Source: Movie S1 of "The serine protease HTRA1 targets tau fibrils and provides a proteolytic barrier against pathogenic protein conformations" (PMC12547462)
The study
The authors use purified proteins and cultured cells to ask how HTRA1, a secreted protease also found inside cells, deals with soluble and fibrillar tau, the protein that forms amyloid fibrils in Alzheimer's disease.

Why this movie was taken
Living SH-SY5Y human neuroblastoma cells were given DyLight 488-labelled tau seeds (sonicated tau fibrils; green) 24 h before imaging, then washed and given extracellular HTRA1 S328A, a proteolytically inactive mutant (probably the mCherry fusion in conditioned medium). HTRA1 is magenta in the frames (the legend says red); colocalised particles are white. Single panel, spinning disk confocal, 40x objective. Methods give one image every 5 min for 2 h, then every 15 min for 28 h. The printed clock runs from 0:24:04 to 30:11:10, read as hours; the legend says 30 min, probably an error. Scale bar 5 µm. The file matches Movie S1 by order and labels, but the similar Movie S3 (active HTRA1) cannot be fully excluded.

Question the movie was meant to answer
What happens to the HTRA1 and tau signals in these cells over time, and do they overlap?

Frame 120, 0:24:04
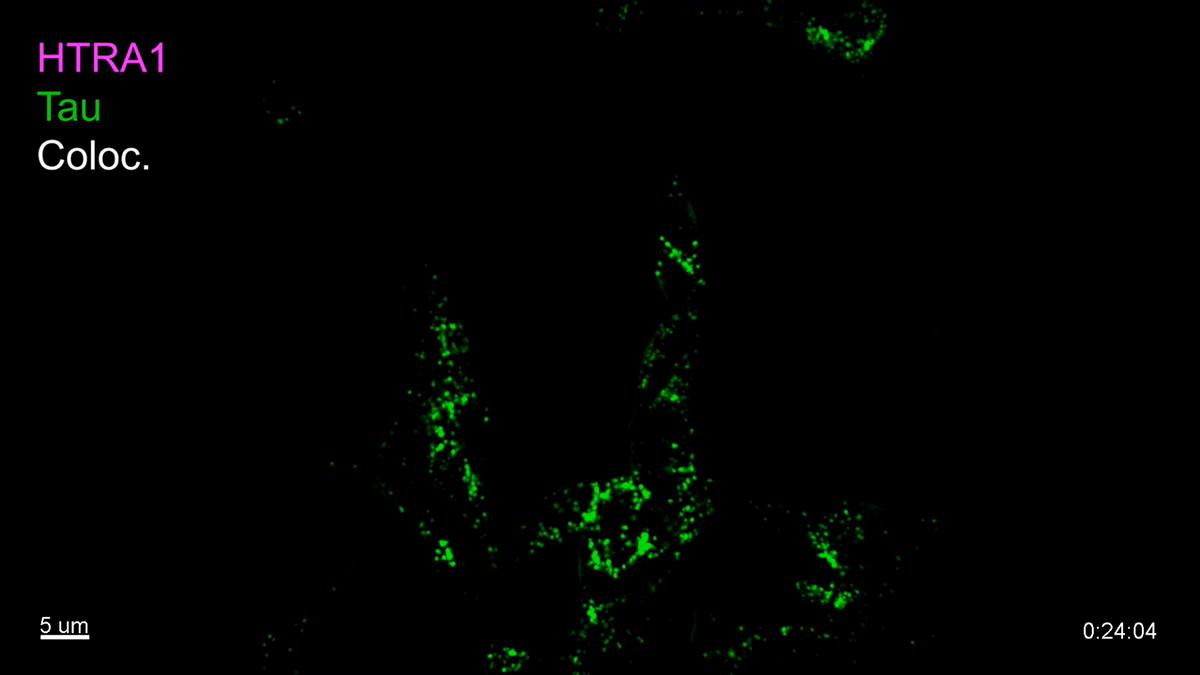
These SH-SY5Y neuroblastoma cells have taken up tau seeds over the past day and now hold them in many separate puncta. In other cells, tau fibrils bind heparan sulfate proteoglycans and related receptors at the surface, enter by endocytosis or macropinocytosis, and collect in late endosomes and lysosomes, where amyloid resists degradation. The pattern here fits that route: tau puncta are scattered along elongated cells, and in one rounder cell they cluster around a dark, tau-free centre, probably the nucleus. No membrane or lysosome marker confirms the compartment, and some seeds could still be stuck to the outside. DyLight 488 also reports the dye, so it cannot tell intact fibrils from labelled fragments.

HTRA1 is a trimeric serine protease. Replacing the catalytic serine with alanine (S328A) removes cleavage but should leave substrate binding possible, so the experiment asks whether protease added outside can enter and reach tau already inside, without destroying it.

At 24 minutes on the clock, neither HTRA1 nor overlap is detectable. HTRA1 has probably not yet been concentrated by the cells, and any dilute protein in the medium or on membranes lies below the display threshold. The cells are therefore loaded with tau but not visibly with HTRA1, the baseline for what follows.

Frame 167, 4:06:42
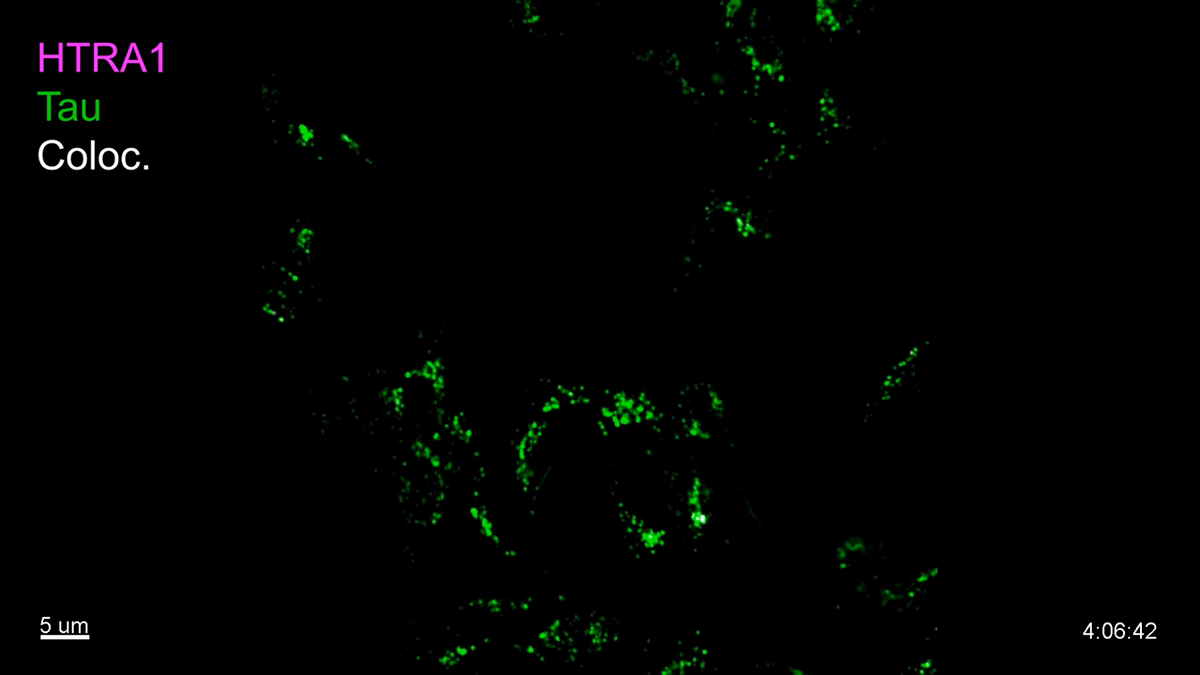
HTRA1 S328A is beginning to reach the tau-loaded compartments. Overlap is first faintly visible at about 2:48, and by 4:06 it marks one strong spot in a cell of the central group and a few fainter puncta in neighbouring cells. Most tau puncta still lack detectable HTRA1, and no HTRA1 stands out away from tau. The hours-long delay and punctate arrival suit endocytosis followed by delivery to older, tau-filled late endosomes or lysosomes, where mCherry, if present, would resist acid and accumulate. HTRA1 could also be retained by binding fibrils directly, or could enter bound to tau still on the surface; sharing a small vesicle would look the same as binding. Bleed-through from tau seems unlikely, since bright puncta showed no overlap at the start.

The cells are moving and regrouping, and the elongated column has broken up while others have entered the field. Their tau travels with them as discrete puncta, with no clear sign of overall clearance.

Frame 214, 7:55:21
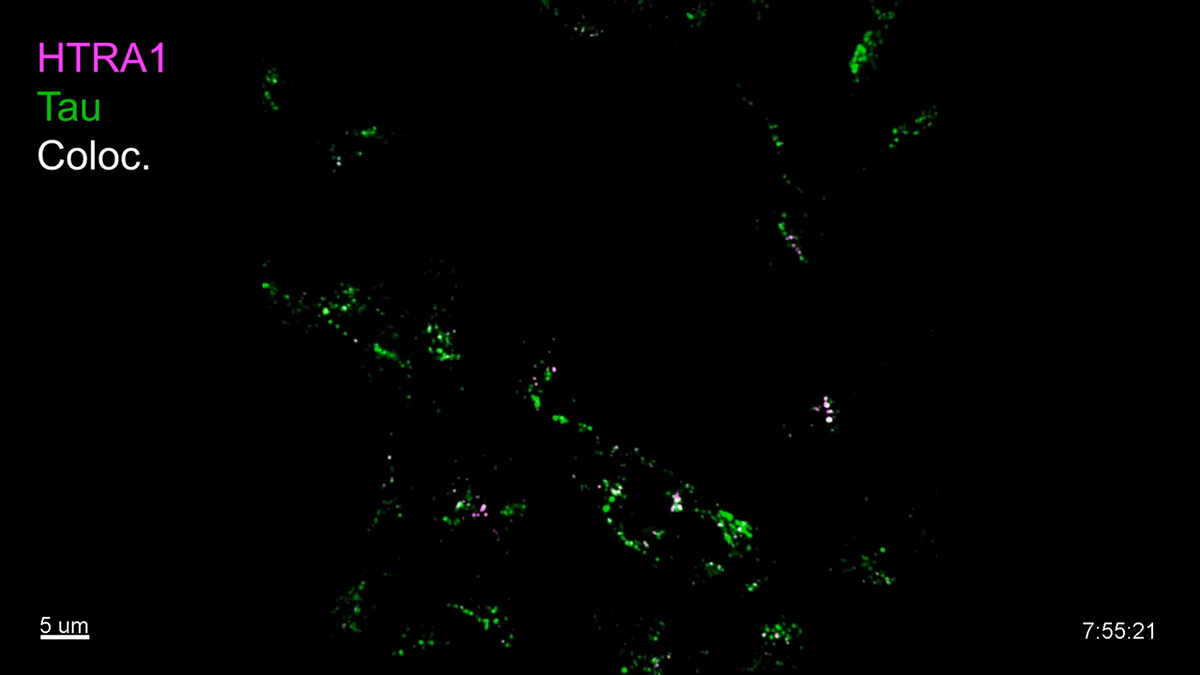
HTRA1 S328A is now accumulating in many cells, mostly in compartments that already hold tau. Overlap spreads from isolated spots to several puncta per cell between about 5:24 and 7:55. In the isolated spindle-shaped cell beside the central group, tau puncta acquire HTRA1 from about 5:24, and by 7:55 a compact cluster shows mostly overlap. The gradual rise suggests continued uptake feeding a retaining late endosomal or lysosomal pool.

Loading is uneven: within one cell, HTRA1-rich puncta lie beside tau puncta without detectable HTRA1. Perhaps only some tau vesicles have fused with newer endocytic cargo, or fibrils differ in accessibility. From about 6:00, a few puncta are dominated by HTRA1, clearest in a cell left of the central group. HTRA1 can therefore apparently collect where tau is scarce, which weakens carriage on tau as its only entry route.

Tau itself has begun to dim. Steady until about 4:06, its summed signal falls by about a third by 7:55, overlapping puncta included, while overlap covers only about a seventh of the tau. Masking by HTRA1 therefore cannot explain the drop; lysosomal proteolysis, bleaching, focus or tau-rich cells leaving the field could.

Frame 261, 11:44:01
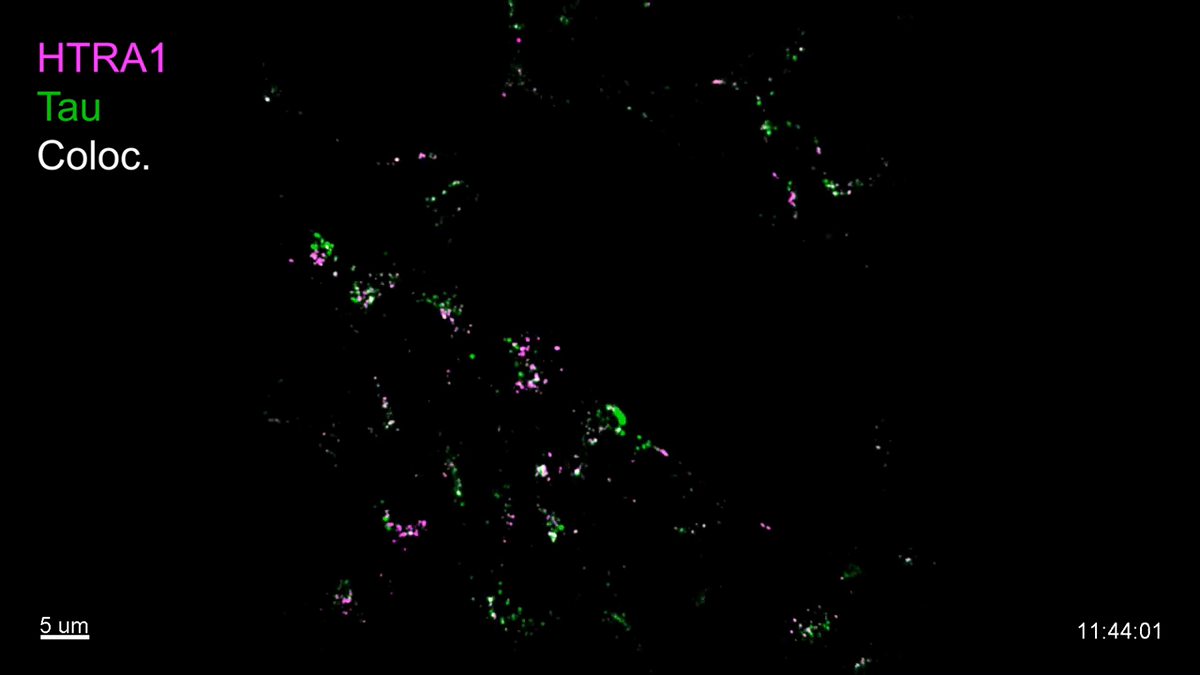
HTRA1 S328A has now built up in most of the tau-loaded cells, and HTRA1-dominated puncta are no longer exceptional. They multiply from about 9:43, and the cell left of the central group, HTRA1-rich since about 6:00, now holds a compact arc of them with only a little tau. This suggests continuing endocytosis is filling much of the late endosomal and lysosomal system, whether or not a vesicle holds seeds.

Mixing stays incomplete. Several cells carry HTRA1-rich and tau-rich puncta side by side, with overlap in only some, and one central cell keeps a bright, compacting tau mass with little detectable HTRA1. Dense fibrils may be poorly accessible, or that compartment may rarely fuse with newer cargo.

Tau-only signal shrinks for two reasons: nearly half of the tau now overlaps HTRA1, and tau in total, overlap included, has fallen to just under half of its starting signal. Because this HTRA1 is catalytically dead, its cleavage cannot explain the loss. Bleaching, focus, cell movement or the cells' own lysosomal proteases could, perhaps helped by non-proteolytic remodelling, since inactive HTRA1 remodels alpha-synuclein fibrils in other work (PMC10948756).

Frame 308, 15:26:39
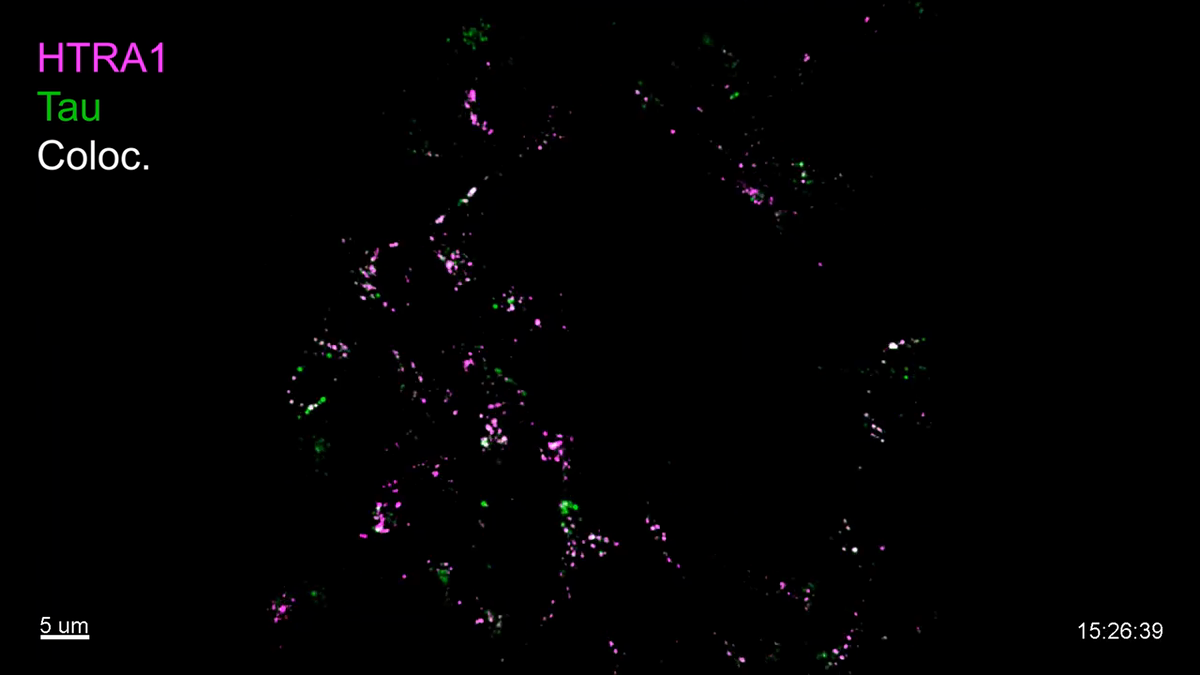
The balance inside the cells has tipped, and HTRA1 S328A now outweighs tau in most puncta clusters. The shift is gradual and clearest after about 14:00. Both sides contribute: HTRA1 in the medium can still be endocytosed and its signal rises by about half after 11:44, while tau, whose seeds were washed away, falls to about a third of its starting signal. Many HTRA1 puncta are pale, indicating some overlap, and about half of the HTRA1 area still carries detectable tau. Puncta partly encircle dark, probably nuclear, centres in several cells, consistent with perinuclear late endosomes and lysosomes.

The central cell's dense tau mass becomes a smaller, looser clump between 12:56 and 14:50, with overlap at its edges and HTRA1-rich puncta alongside. It blurs around 13:50 to 14:20, so it is probably leaving focus, though it may also be dispersing; the mutant cannot be cutting it. Tau-rich cells at the group's outer left edge, apparent from 13:38, show strong overlap by 14:50, yet tau-only puncta remain at 15:26. Even late, access to seeds stays uneven.

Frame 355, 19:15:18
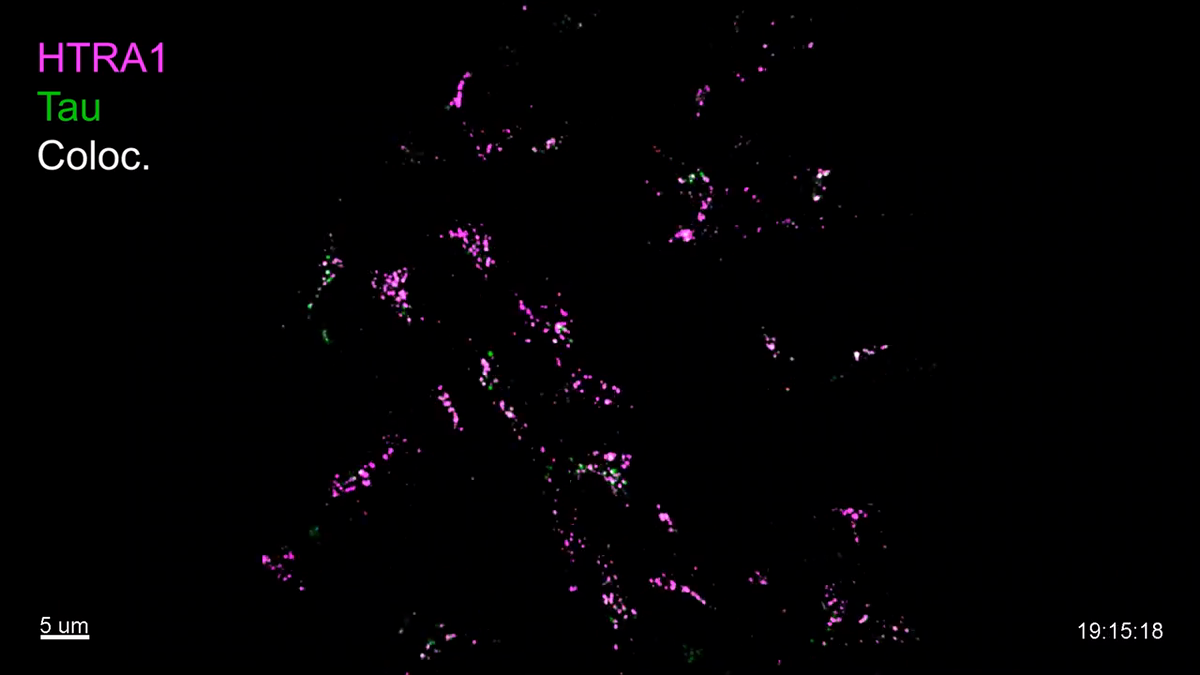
HTRA1 S328A continues to accumulate, rising by about half since 15:26, so by 19:15 few cells hold tau without it; more than four-fifths of the remaining tau now overlaps HTRA1. In the central group's lower cell, the dense tau mass is still mostly free of HTRA1 at 16:08, while a separate cluster already rich in overlap lies a few micrometres away. That cluster closes in by 16:33 and touches the mass by 16:39 to 16:45, and from 17:20 the two loosen into a mix of tau, HTRA1 and overlapping puncta. Several tau puncta stay HTRA1-free to about 19:03. The new overlap beside the mass is therefore mainly vesicles brought together, not HTRA1 penetrating a dense aggregate. The cells at the group's outer left edge lag: they stay tau-rich until about 18:00 and later show more HTRA1, with some faint tau-only puncta left.

HTRA1 itself stays in discrete puncta with no visible diffuse spread, suggesting retention in vesicles rather than widespread leakage into cytosol. After 18:33 the lower-left cell's compact cluster stretches into a row, probably as the cell elongates and carries its vesicles into a process. Tau in total has fallen to about a quarter of its start, so masking is not the whole story; bleaching and cellular degradation remain unseparated.

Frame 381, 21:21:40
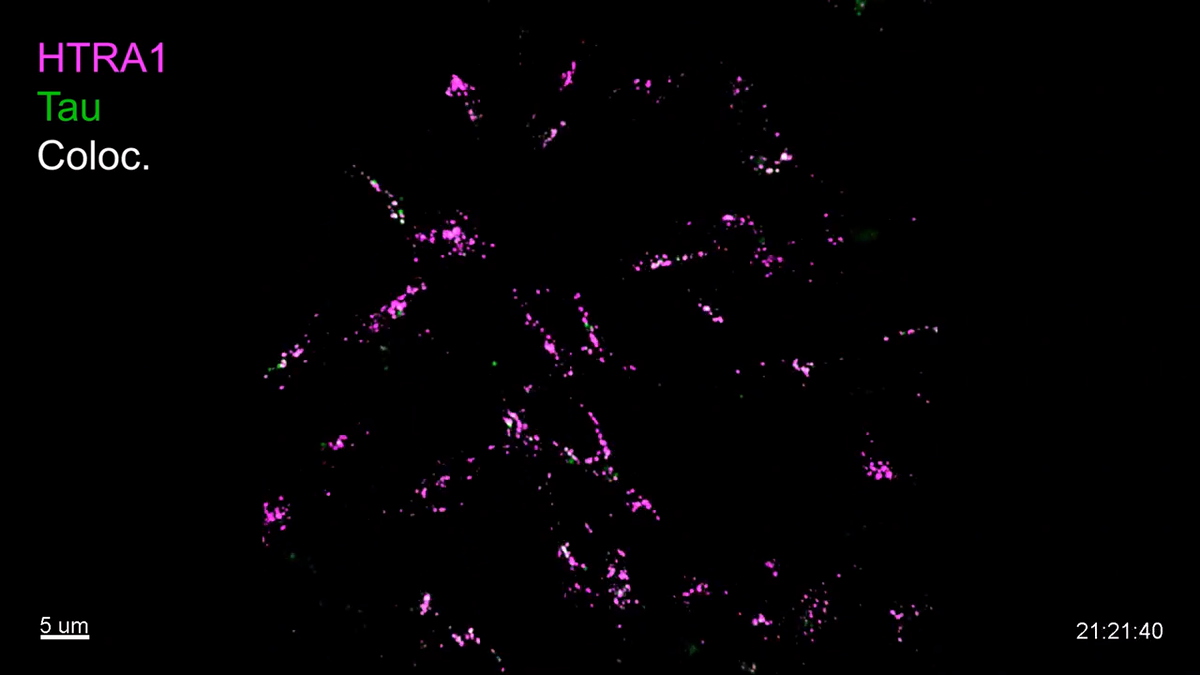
The cells are still filling: HTRA1 S328A rises by about a fifth over this stretch and occupies most vesicle clusters, while tau persists mostly as overlap and fades slowly, to roughly a fifth of its starting signal. From 19:57 to 20:09 tau and overlap vanish everywhere, then return by 20:15, so these are missed tau exposures, not clearance. HTRA1 alone in those images marks nearly every cluster, including the lower central cell that had long held HTRA1-free tau and, sparsely, the tau-rich cell at the outer left edge.

Cell shape changes too. Compact clusters in the upper-left and central cells draw out into rows by 21:21, probably as cells elongate and vesicles align along processes. One central cluster becomes two rows after 20:15; without a membrane marker, two cells separating, division and reshaping look alike.

One tau punctum stays nearly still and free of HTRA1 as neighbouring clusters move away. It may be a seed stuck outside the cells, where endocytosed HTRA1 could not reach it. This fits HTRA1 accumulating by uptake, although free HTRA1 could still have bound it. It also dims by about a third, so tau label can fade where no HTRA1 is detected.

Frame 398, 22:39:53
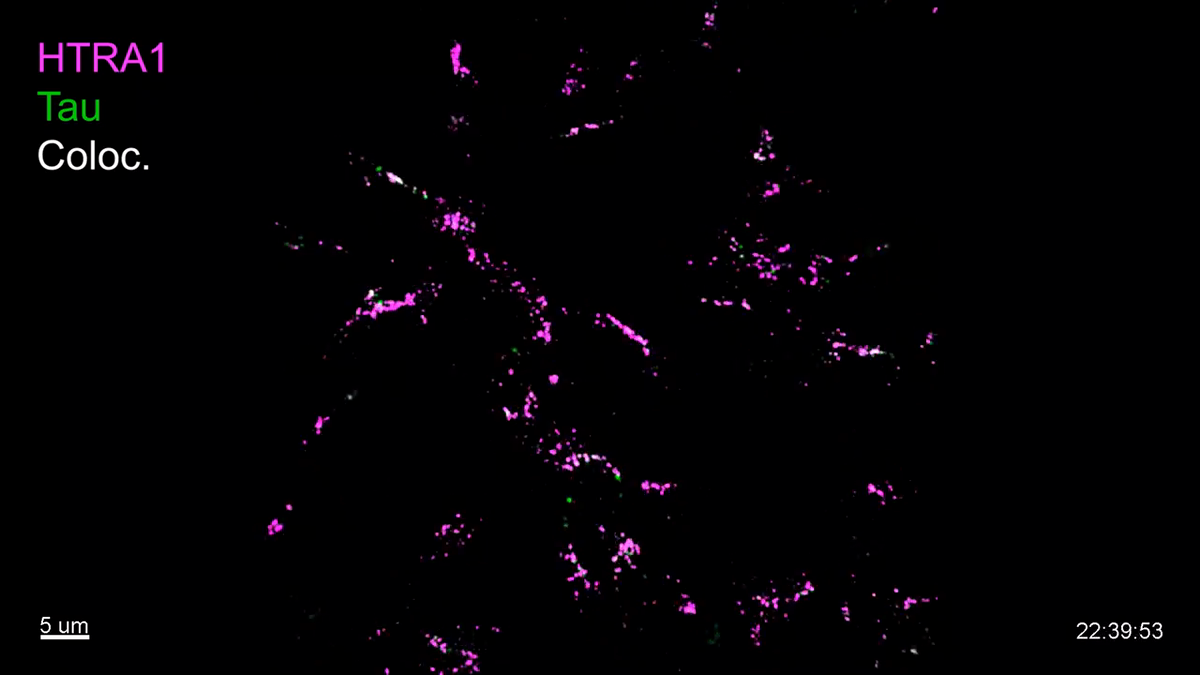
The cells now take up HTRA1 S328A more slowly, with its signal up only a few percent since 21:21, while tau fades by roughly a further sixth, so most visible change is vesicle and cell movement. The two central rows, parallel at 21:21, part: one breaks into a clump that shifts toward the lower group, while the other moves outward as a compact rod. This makes two separate cells more likely, though not certain. By 22:39 a loose chain of HTRA1-rich puncta reaches from the upper-left cell to the central group, perhaps vesicles in a process or in touching cells.

The tau-rich outer-left cell draws up against its HTRA1-rich neighbour by 22:27, yet tau, overlap and HTRA1 puncta stay distinct, so closeness has not mixed their contents.

Near a small cell at the left, a smooth round HTRA1 body without tau, about 1 µm across by the printed bar, appears at 22:09, lies about 8 µm away at 22:16 and is then gone. The cell's own puncta stay separate throughout, so this is probably a freely drifting vesicle, bleb or debris, not its lysosomes packing together. The nearly stationary tau punctum still lacks HTRA1 and keeps dimming, which continues to fit an extracellular seed losing label.

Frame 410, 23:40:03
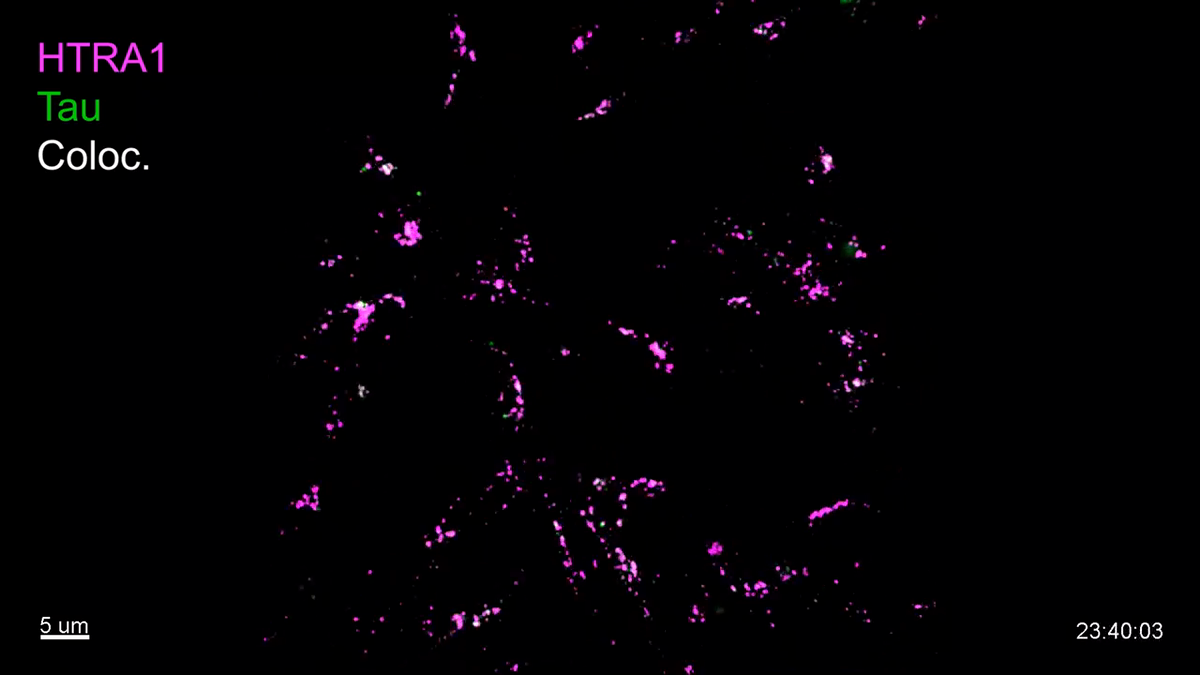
The cells' HTRA1 S328A load creeps up by about 5% and tau fades slightly while their vesicle populations regroup, so trafficking and shape change dominate. The chain between the upper-left cell and the central group comes apart by 23:09, and its middle puncta gather into a separate cluster. They therefore probably belonged to a neighbouring cell rather than to one long process. The upper-left cell's vesicles and the outer-left cell's row draw into compact clumps, while two lower central clusters stretch into roughly parallel rows by 23:40. Microtubule-based transport and cell reshaping could both do this.

The nearly stationary tau punctum is still in place at 23:40, within a few micrometres of where it was at 19:15. HTRA1 puncta now lie right beside it, yet it has no detectable HTRA1 of its own, and it has lost at least half of its tau signal. An extracellular seed, or a vesicle that has not fused with new cargo, would fit; its dimming points to bleaching or label loss that needs no HTRA1. A different tau punctum among the lower clusters moves with them after about 22:52 and shows overlap at 23:28, but is mostly tau again by 23:40. It therefore probably crossed or touched an HTRA1 vesicle rather than fusing with one.

Tau elsewhere persists, mainly as overlap.

